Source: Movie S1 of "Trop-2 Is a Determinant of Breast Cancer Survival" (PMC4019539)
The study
Trop-2 is a transmembrane glycoprotein and calcium signal transducer found both at the cell membrane and in the cytoplasm. The authors use antibodies to compare these two pools in cultured cells and in breast tumour samples, and ask how each relates to patient outcome.

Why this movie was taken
It belongs to the tests of whether membrane Trop-2 is functionally competent. Antibodies are used to cross-link Trop-2 at the cell surface. The matching still figure uses MTE 4-14 cells transfected with Trop-2, given a primary anti-Trop-2 antibody (T16 or 2EF) and then a secondary antibody conjugated to Alexa 488; the movie probably uses the same system, but its cell line and primary antibody are not stated. Two side-by-side panels show one field: green (left), probably the Alexa 488 secondary antibody; red (right), not explained, possibly a label on Trop-2 itself. A white arrowhead marks the same cell in both panels; its meaning is not given. Frame interval, duration and scale are not given.

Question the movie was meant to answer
What happens to the distribution of the antibody and of Trop-2 in these cells over time after antibody cross-linking?

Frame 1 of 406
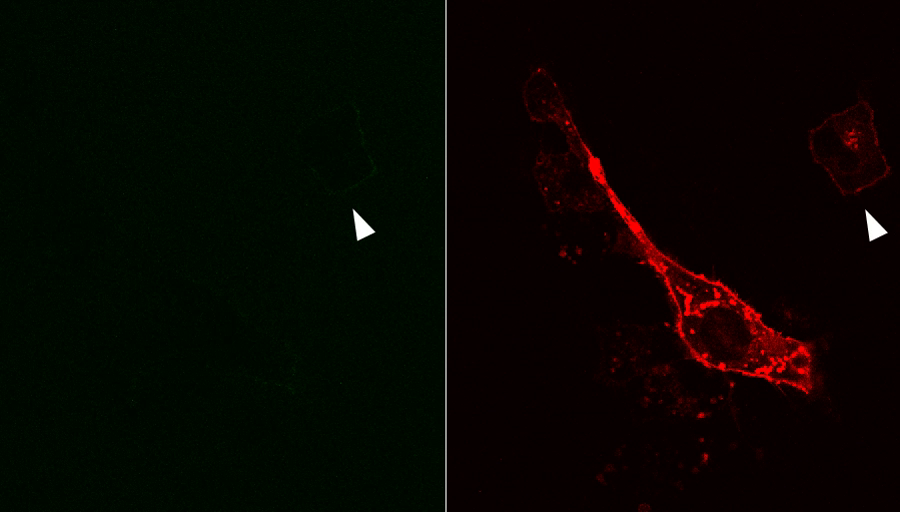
Trop-2 spans the plasma membrane once, with a large extracellular region that antibodies can reach and a short cytoplasmic tail linked in other work to calcium and PKC signalling. A bivalent primary antibody pairs Trop-2 molecules, and a secondary antibody joins those pairs into larger clusters. In many surface receptors, such clustering causes patching, capping or endocytosis. The experiment asks whether membrane Trop-2 responds this way, while Trop-2 already inside the cell should stay out of the antibody's reach.

At the start, the antibody has barely marked the cells: its probable Alexa 488 signal is only a faint trace along the edge of the arrowed cell and parts of the large cell's margin, with no clear internal pool. This fits the beginning of surface binding, though weak detection could look similar.

The second label, possibly Trop-2, already occupies both surface and interior. The large spindle-shaped cell carries it along its membrane, its long process and many vesicles around a dark nucleus. The arrowed cell has a thin rim and a compact internal cluster, perhaps Golgi or recycling endosomes. Those internal pools therefore probably reflect normal trafficking, although uptake before filming cannot be excluded. Neighbouring cells show only scattered puncta, consistent with uneven expression after transfection.

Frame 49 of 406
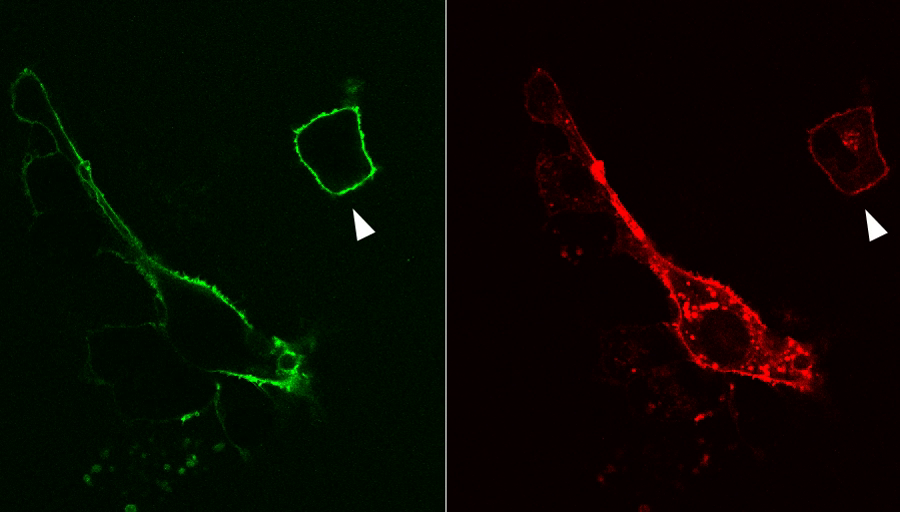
The antibody is now loading the accessible cell surface. Binding stays minimal at first, then climbs steeply from about frame 25, as expected when antibody diffuses in and finds its target. The arrowed cell and the large cell's free edges fill first, including fine spikes that are probably microvilli or filopodia; the long process and the neighbours' margins follow. The large cell's side facing its neighbours stays far weaker than its free edge, perhaps because antibody penetrates contacts poorly.

The arrowed cell's interior stays dark for antibody while its perinuclear cluster keeps the second label, so that pool is inaccessible and uptake is not yet evident. At the large cell's blunt end, antibody outlines a ring as the nearby surface fills, suggesting a membrane fold or cup still open to the medium, although an early macropinosome is possible.

The second label keeps its internal pools nearly unchanged, but on the arrowed cell's rim it rises by about half as the antibody loads. That could be Trop-2 arriving at the surface, or antibody fluorescence crossing into this channel. Antibody-lined neighbours show that my "only scattered puncta" underestimated their surface antigen, if binding is specific.

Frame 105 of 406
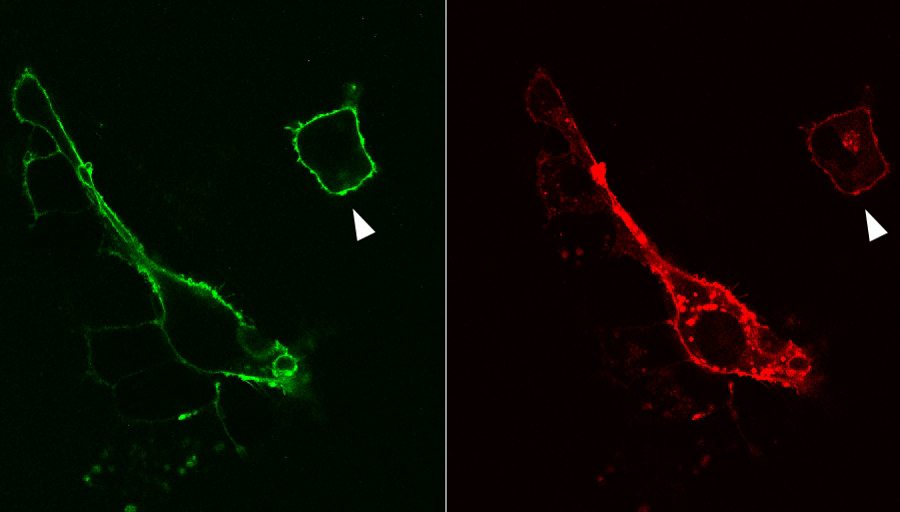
Antibody binding levels off on the exposed surface after about frame 57, while the sheltered membrane fills slowly. The large cell's neighbour-facing side gains enough to show as a continuous line, yet it is still only about a quarter as bright as the free edge near frame 97. This supports slow penetration into contacts, although antibody-bound Trop-2 diffusing in from free edges could contribute.

The arrowed cell briefly shows a clumpy patch of antibody at its lower pole at frame 97, in both labels, and it is almost gone by frame 105. Faint haze marks the same place from about frame 73. So brief an appearance could be a ruffle folding and relaxing, or sloping membrane passing through focus; it does not yet make a cap. Elsewhere the rim sends out knobs and a small tuft, probably microvilli, but the label along it is no more uneven than at frame 49, so patching is not evident.

No clear antibody vesicles lie deeper in the arrowed cell, and its perinuclear pool still lacks matching antibody. At the large cell's blunt end, the ring stays put, favouring a stable fold or cup over a macropinosome moving inward, and a second, fainter antibody arc appears beside it from about frame 73, probably another membrane cup.

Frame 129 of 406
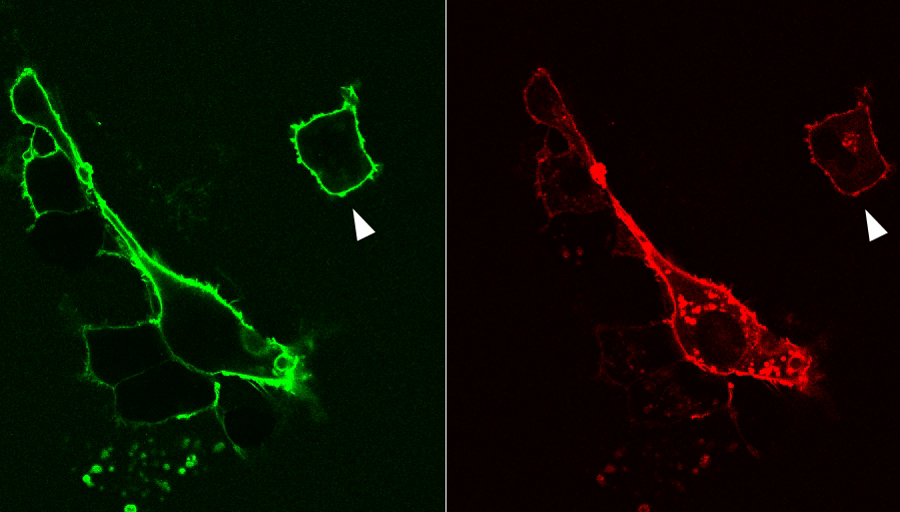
Antibody loading picks up again after the pause. Between about frames 113 and 129, rims of the large cell, the arrowed cell and the neighbours all brighten, and so does the medium. The second label also rises on the arrowed rim, the neighbours' margins and fixed debris, and slightly in the medium, while the arrowed cell's perinuclear pool stays constant. More free antibody is therefore probably arriving, with some of its fluorescence crossing into the second channel; higher gain on the antibody channel may add to the apparent size of the jump.

Against this brighter medium, cell interiors stand out as dark silhouettes: intact membranes still exclude the antibody. One rounded cell beside the long process is dark yet has almost no rim of its own, which supports specific binding to cells that display the antigen and fits uneven Trop-2 expression.

The arrowed cell's corner tufts enlarge and its rim stays knobbly, but antigen remains around the whole perimeter, without a cap; the patch seen briefly at its lower pole has not returned. Its perinuclear pool still lacks matching antibody. In the large cell, second-label vesicles keep rearranging without clear antibody counterparts, so they probably reflect ongoing traffic rather than uptake of cross-linked Trop-2.

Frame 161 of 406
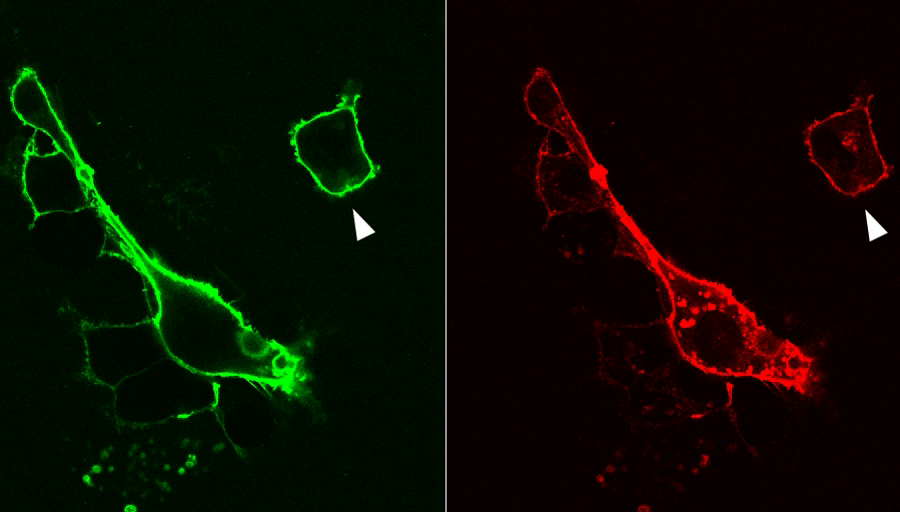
The antibody-rich membranes hold or gain label while the rest of the field passes a peak. The large cell's rim and process thicken, partly because the display is saturated there, and its neighbour-facing side keeps filling. The neighbours' margins, fixed debris and medium brighten until about frames 137–145 and then fade. In the medium the second channel barely falls, so lower gain on the antibody channel probably explains much of the fading, rather than free antibody being used up.

The arrowed cell's rim stays level for antibody while its second-channel signal rises by about a third, with the perinuclear pool constant. The rim is probably still binding antibody that the reduced gain hides, although Trop-2 arriving at the surface would also fit. Antibody haze appears inside its lower edge, where the patch flashed up at frame 97, perhaps from sloping membrane or early uptake. The rim remains continuous, without a cap, and the perinuclear pool still lacks matching antibody, so large-scale uptake is not established.

At the large cell's blunt end, the first ring narrows, and the fainter arc beside it fills into a second, larger rounded outline, with a faint second-label counterpart. This could be an antibody-lined membrane pocket, possibly forming a macropinosome, but a surface fold entering focus would look the same.

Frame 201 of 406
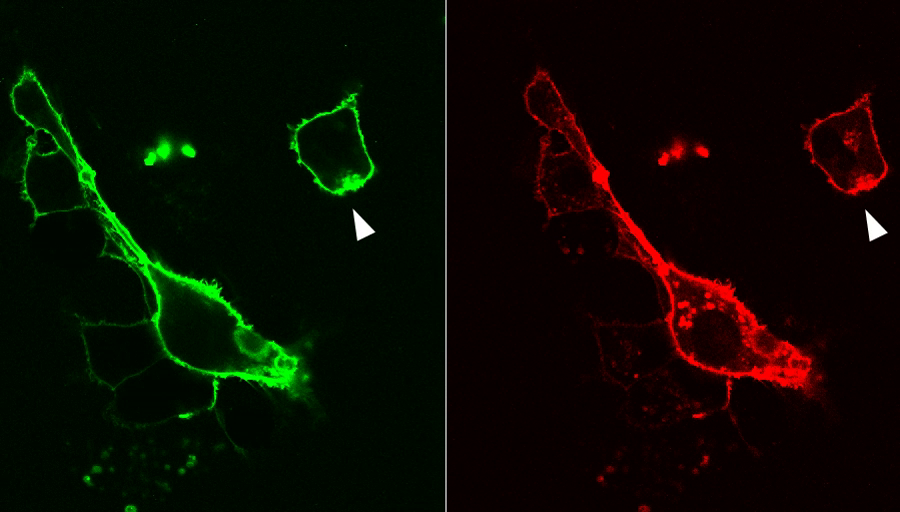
The arrowed cell now gathers antibody-bound membrane at one pole. The haze inside its lower edge becomes a lumpy cluster by about frame 169 and persists through frame 201, when it holds about 20% of the cell's antibody signal in this section, up from 12% at frame 161. This is the same place as the brief patch at frame 97. The second label builds up there too, but it cannot independently identify Trop-2: it has risen with the antibody even on debris outside the cells, so crossover of antibody fluorescence is a likely contributor.

This may mark early capping, in which actin sweeps clusters together, although ruffled membrane or endosomes just beneath the surface would look similar. The remaining rim is still labelled and its second-channel signal does not fall, so it is not being visibly emptied into the cluster. The perinuclear pool still lacks antibody.

In the large cell, the free edge grows tufted, suggesting antigen-rich ruffles or microvilli. The newer rounded outline sharpens while the older ring narrows and distorts further: these are remodelling membrane pockets, and whether they have sealed remains unclear.

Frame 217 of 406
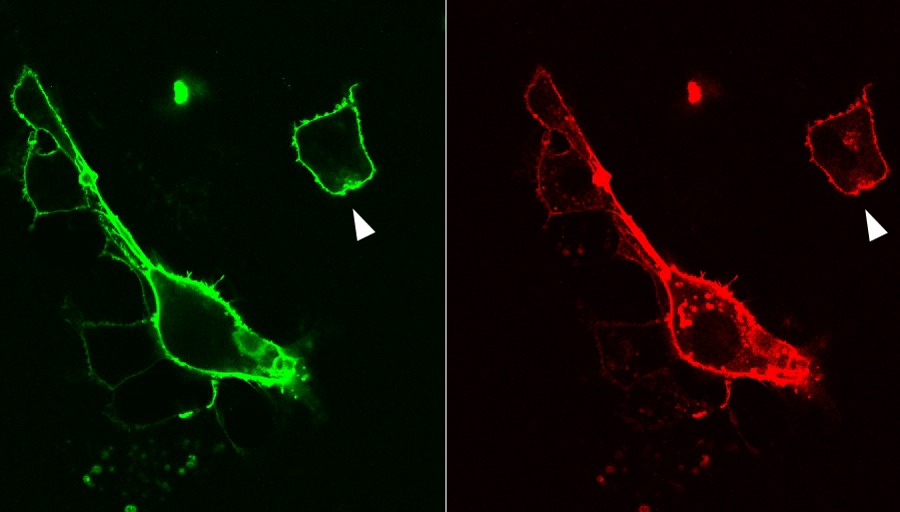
The arrowed cell's polar antibody cluster loosens instead of growing into a cap. It is still dense at about frame 209, but in the next distinct image, at frame 217, it has become a thin bright edge with weaker, grainy haze just inside, and its share of the cell's antibody drops from about 22% to 14%. The second label drops with it, but drifting fluorescent clumps outside the cells now show the same pairing of labels, so this agreement does not show that Trop-2 itself moved. So sharp a loss weakens my "early capping" reading: a transient ruffle collapsing, or sloping membrane leaving focus, now fits at least as well. Some clusters may have been internalised, but no distinct antibody vesicles move inward, and the perinuclear pool gains no clear antibody counterpart.

The rest of that cell's rim stays labelled and studded with small knobs, and its corner tuft draws out into one slender, curved protrusion. On the large cell, the dense tufts give way to a few longer spikes, probably through actin turnover in microvilli or filopodia. Antibody-bound antigen thus remains mostly on a surface that is still remodelling.

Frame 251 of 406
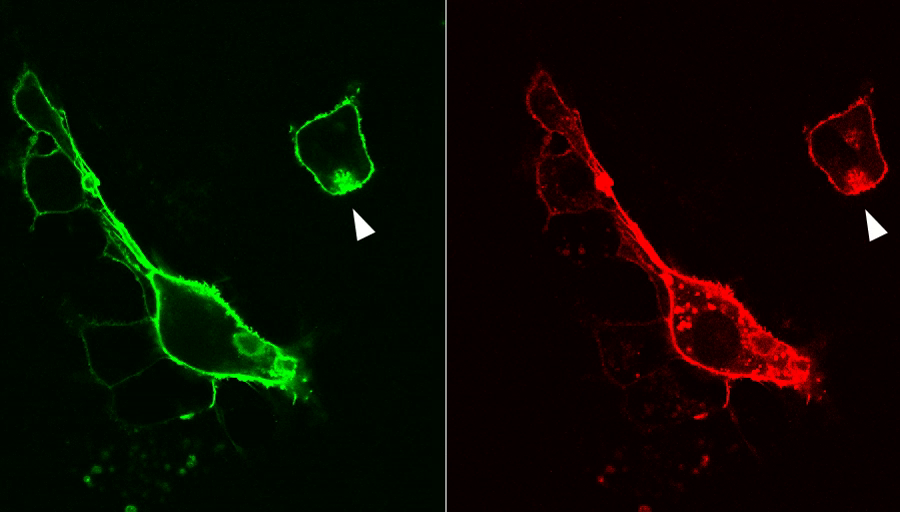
The arrowed cell again gathers antibody-bound membrane at the same pole. From the thin edge at frame 217, a small lobe appears by about frame 234, then thickens and extends inward through frame 251, raising the pole's share of the cell's antibody from about 14% to 27%. The second label rises alongside, as crossover would also predict. This recurrence makes my "transient ruffle collapsing" reading too simple and revives a capping-like process, possibly driven by cortical actin, though a sloping, folded membrane moving in and out of focus could also recur at one place. The cluster's coarse, finger-like texture suggests folded or microvillus-rich membrane, so it may still be surface, though endosomes packed just beneath cannot be excluded.

The rest of the rim stays labelled but loses some knobs, and the curved corner protrusion shortens and breaks into faint remnants. The rim's antibody dims slightly but its second-channel signal stays level, so clusters need not be draining from it toward the pole; protrusions may simply be retracting or leaving focus. The perinuclear pool still lacks a clear antibody counterpart.

The large cell replaces its longer spikes with dense, short tufts by frame 228 without capping. Its newer rounded outline persists through repeated images, favouring a real membrane pocket, open or sealed.

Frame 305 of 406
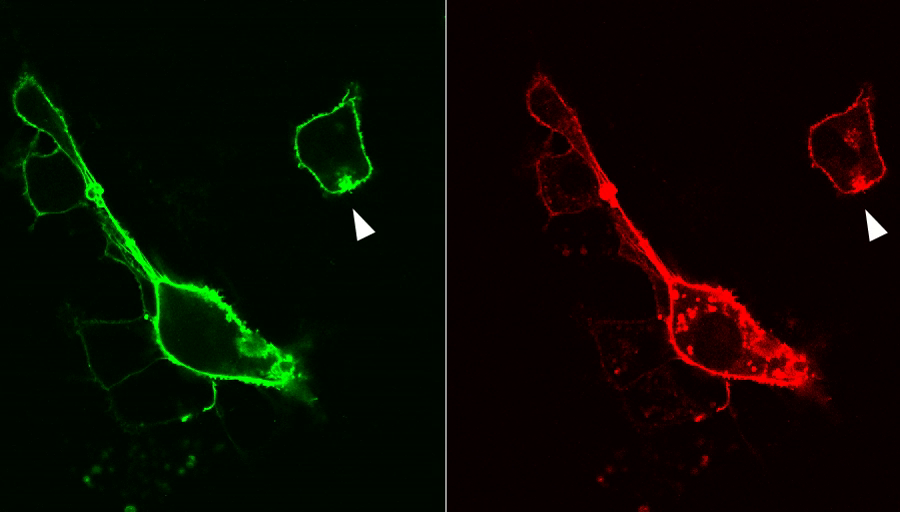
The arrowed cell keeps a polar cluster, but its size swings. The cluster holds about 28% of the cell's antibody at frame 281, shrinks to 17% by frame 297, then partly recovers as a smaller, compact knot by frame 305, with the second label changing in step. It never fully disperses, which favours a lasting site of gathered membrane over a single brief ruffle. The rapid loss and recovery, however, fit folding or a slight focus change better than steady capping. The rest of the rim looks thinner and more finely beaded, but its second-channel signal is hardly lower than before, so the cap, if it is one, has not emptied the rim. The knot may be tightly folded surface or endosomes just beneath it. The perinuclear pool shows no clear gain of antibody; one faint, diffuse spot just beside it has been present since antibody loading and does not grow, so delivery there remains unproven.

The large cell keeps its antigen spread over the surface while its free edge becomes knobbly. Its newer rounded outline holds until about frame 296, then becomes an irregular patch by frame 305, probably a pocket collapsing or leaving focus. Its vesicles carrying the second label still lack clear antibody counterparts, so most of this pool remains separate from the antibody-bound surface.

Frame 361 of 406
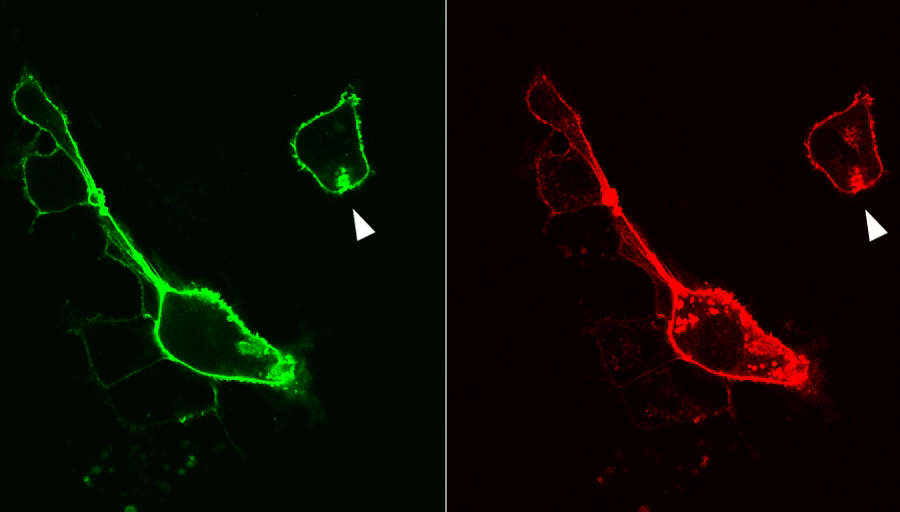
The arrowed cell holds its polar accumulation, and the first discrete antibody dots appear inside it. From about frame 337, three or four small dots lie between the cluster and the perinuclear pool and at the edge of that pool, some staying nearly in place over many images; no such persistent dots were there before. These are probably early endocytic vesicles carrying antibody, although dots on overlying membrane cannot be excluded. In other cells, a Trop-2-binding antibody construct was internalised into cytoplasmic puncta (PMC4015355). Uptake here is slight, and the perinuclear pool as a whole gains no antibody.

The knot at the pole narrows by about frame 345 into a column of lumps pointing inward from the edge, in both labels. The column may be deep membrane folds or endosomes close to the surface; no large lump travels inward. The rim remains labelled with distinct knobs, while the far corner protrusion curls into a beaded tuft.

The large cell still does not cap, and one or two faint antibody dots also show inside it. Its rounded outline reappears around frames 324–333 before becoming a patch again, so my "collapsing" was too final; a flexing membrane pocket or focus shifts fit better. Its second-label vesicles gather near the base of the process mostly without antibody, so this pool still appears to traffic separately.

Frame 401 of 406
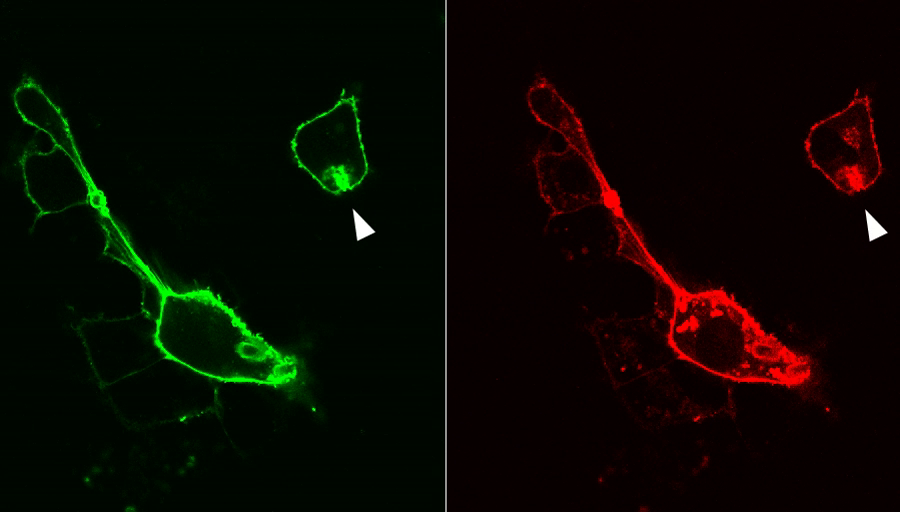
The arrowed cell enlarges its polar accumulation to its greatest extent. The narrow column of lumps widens by about frame 381 into a broad, coarse mass in both labels, and its share of the cell's antibody rises from about 21% at frame 361 to 33% at frame 393; by frame 401 it is slightly smaller and densest near the edge, with a looser fringe inside. The lumps spread beside the membrane and do not travel inward, which weakens my suggestion that they were endosomes. A partial cap of folded, antigen-rich membrane fits better, though endosomes held in the cortex remain possible. The rim stays labelled and dims only slightly. A few small antibody dots persist deeper in the cell, probably limited endocytosis, while the perinuclear pool as a whole gains no antibody. The corner tuft shrinks to a small spike, probably as its protrusions retract or leave focus.

In the large cell, the rounded outline returns by frame 381 as a ring with a dark centre in both labels, and persists. This supports a recurring membrane pocket, still open or sealed. More antibody dots appear inside the cell from about frame 377, so slight uptake probably occurs here too, but its large second-label vesicles stay mostly free of antibody. Antibody-bound antigen has thus gathered locally, mainly in the arrowed cell, and most of the internal pool remains separate. Without a control, cross-linking is not shown to be the cause.

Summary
Trop-2 spans the plasma membrane, so antibody reaches only its surface pool; paired primary and secondary antibodies can link these molecules into clusters that cells may patch, cap or internalise. Probable secondary antibody barely marks cells at frame 1, rises steeply from about frame 25, and outlines exposed membrane first. The large cell's sheltered side is still weak near frame 105 and fills over much of the movie. Interiors remain largely dark, although the second label, possibly Trop-2, already marks internal pools. Rims become knobbly, but patching is hard to separate from microvilli.

The arrowed cell gathers antibody at one pole: briefly at frame 97, again from about frame 169, loosening by 217, re-forming by 251, dipping at 297 and largest near 393, with about a third of the cell's antibody in this section. Cortical actin could drive it, but actin is not labelled. A few antibody dots appear inside this cell from about frame 337. The highly labelled large cell never caps; it remodels surface tufts and membrane pockets while its vesicles keep moving, mostly without antibody.

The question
The movie answers partly. Antibody goes from almost absent (frame 1) to lining the cell surface (frame 129), then partly gathers at one pole of the arrowed cell (frames 201, 251, 305 and 401). This resembles partial capping, but the rim stays labelled, the cluster swings in size between successive images, and the large cell does not cap. Late antibody dots suggest slight endocytosis; the perinuclear pool never clearly gains antibody. Whether Trop-2 itself redistributes is less certain. The second label rises with the antibody on rims, and also on debris and drifting clumps outside cells, so crossover of antibody fluorescence probably contributes; only its antibody-free internal pools are clearly independent. The movie holds just 51 distinct images, each repeated, and the antibody channel's gain seems to change. Without a non-cross-linked control, confirmed label identities, a time scale or full cell depth, it cannot prove that cross-linking caused the rearrangement.

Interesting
1. The arrowed cell rebuilds its accumulation at the same pole, first glimpsed at frame 97, and narrows slightly toward it by frame 401. A persistent cortical actin site could trap clusters, or folded, sloping membrane there could pass in and out of focus. Recurrence is clear, mechanism uncertain. Image actin in 3D, with Fab fragments as a non-cross-linking control and actin or myosin inhibitors.

2. Small antibody dots appear inside the arrowed cell from about frame 337, and more in the large cell from about 377. The large cell also shows rounded outlines near its blunt end, one repeatedly appearing and fading. The dots are probably early endocytic vesicles; the outlines could be open folds or slow macropinosomes. Confidence in dots and pockets is moderate, in sealed compartments low. Test with fluid-phase dextran, then acid-strip or quench surface antibody.

3. A bulge along the large cell's long process moves steadily toward the cell body, by over a third of the arrowed cell's width between frames 201 and 401, and the base of the process shifts the same way. The far tip of the process and fixed debris stay almost still, so stage drift is not the cause. This suggests contraction, retraction or transport along the process. Cross-linking Trop-2 raises cytoplasmic calcium in other work (PMC4426947), which could contribute, but the slow movement begins early and ordinary motility is equally possible. I am sure of the movement, not its cause. Compare untreated and Fab-treated cells using a calcium reporter and myosin inhibition.

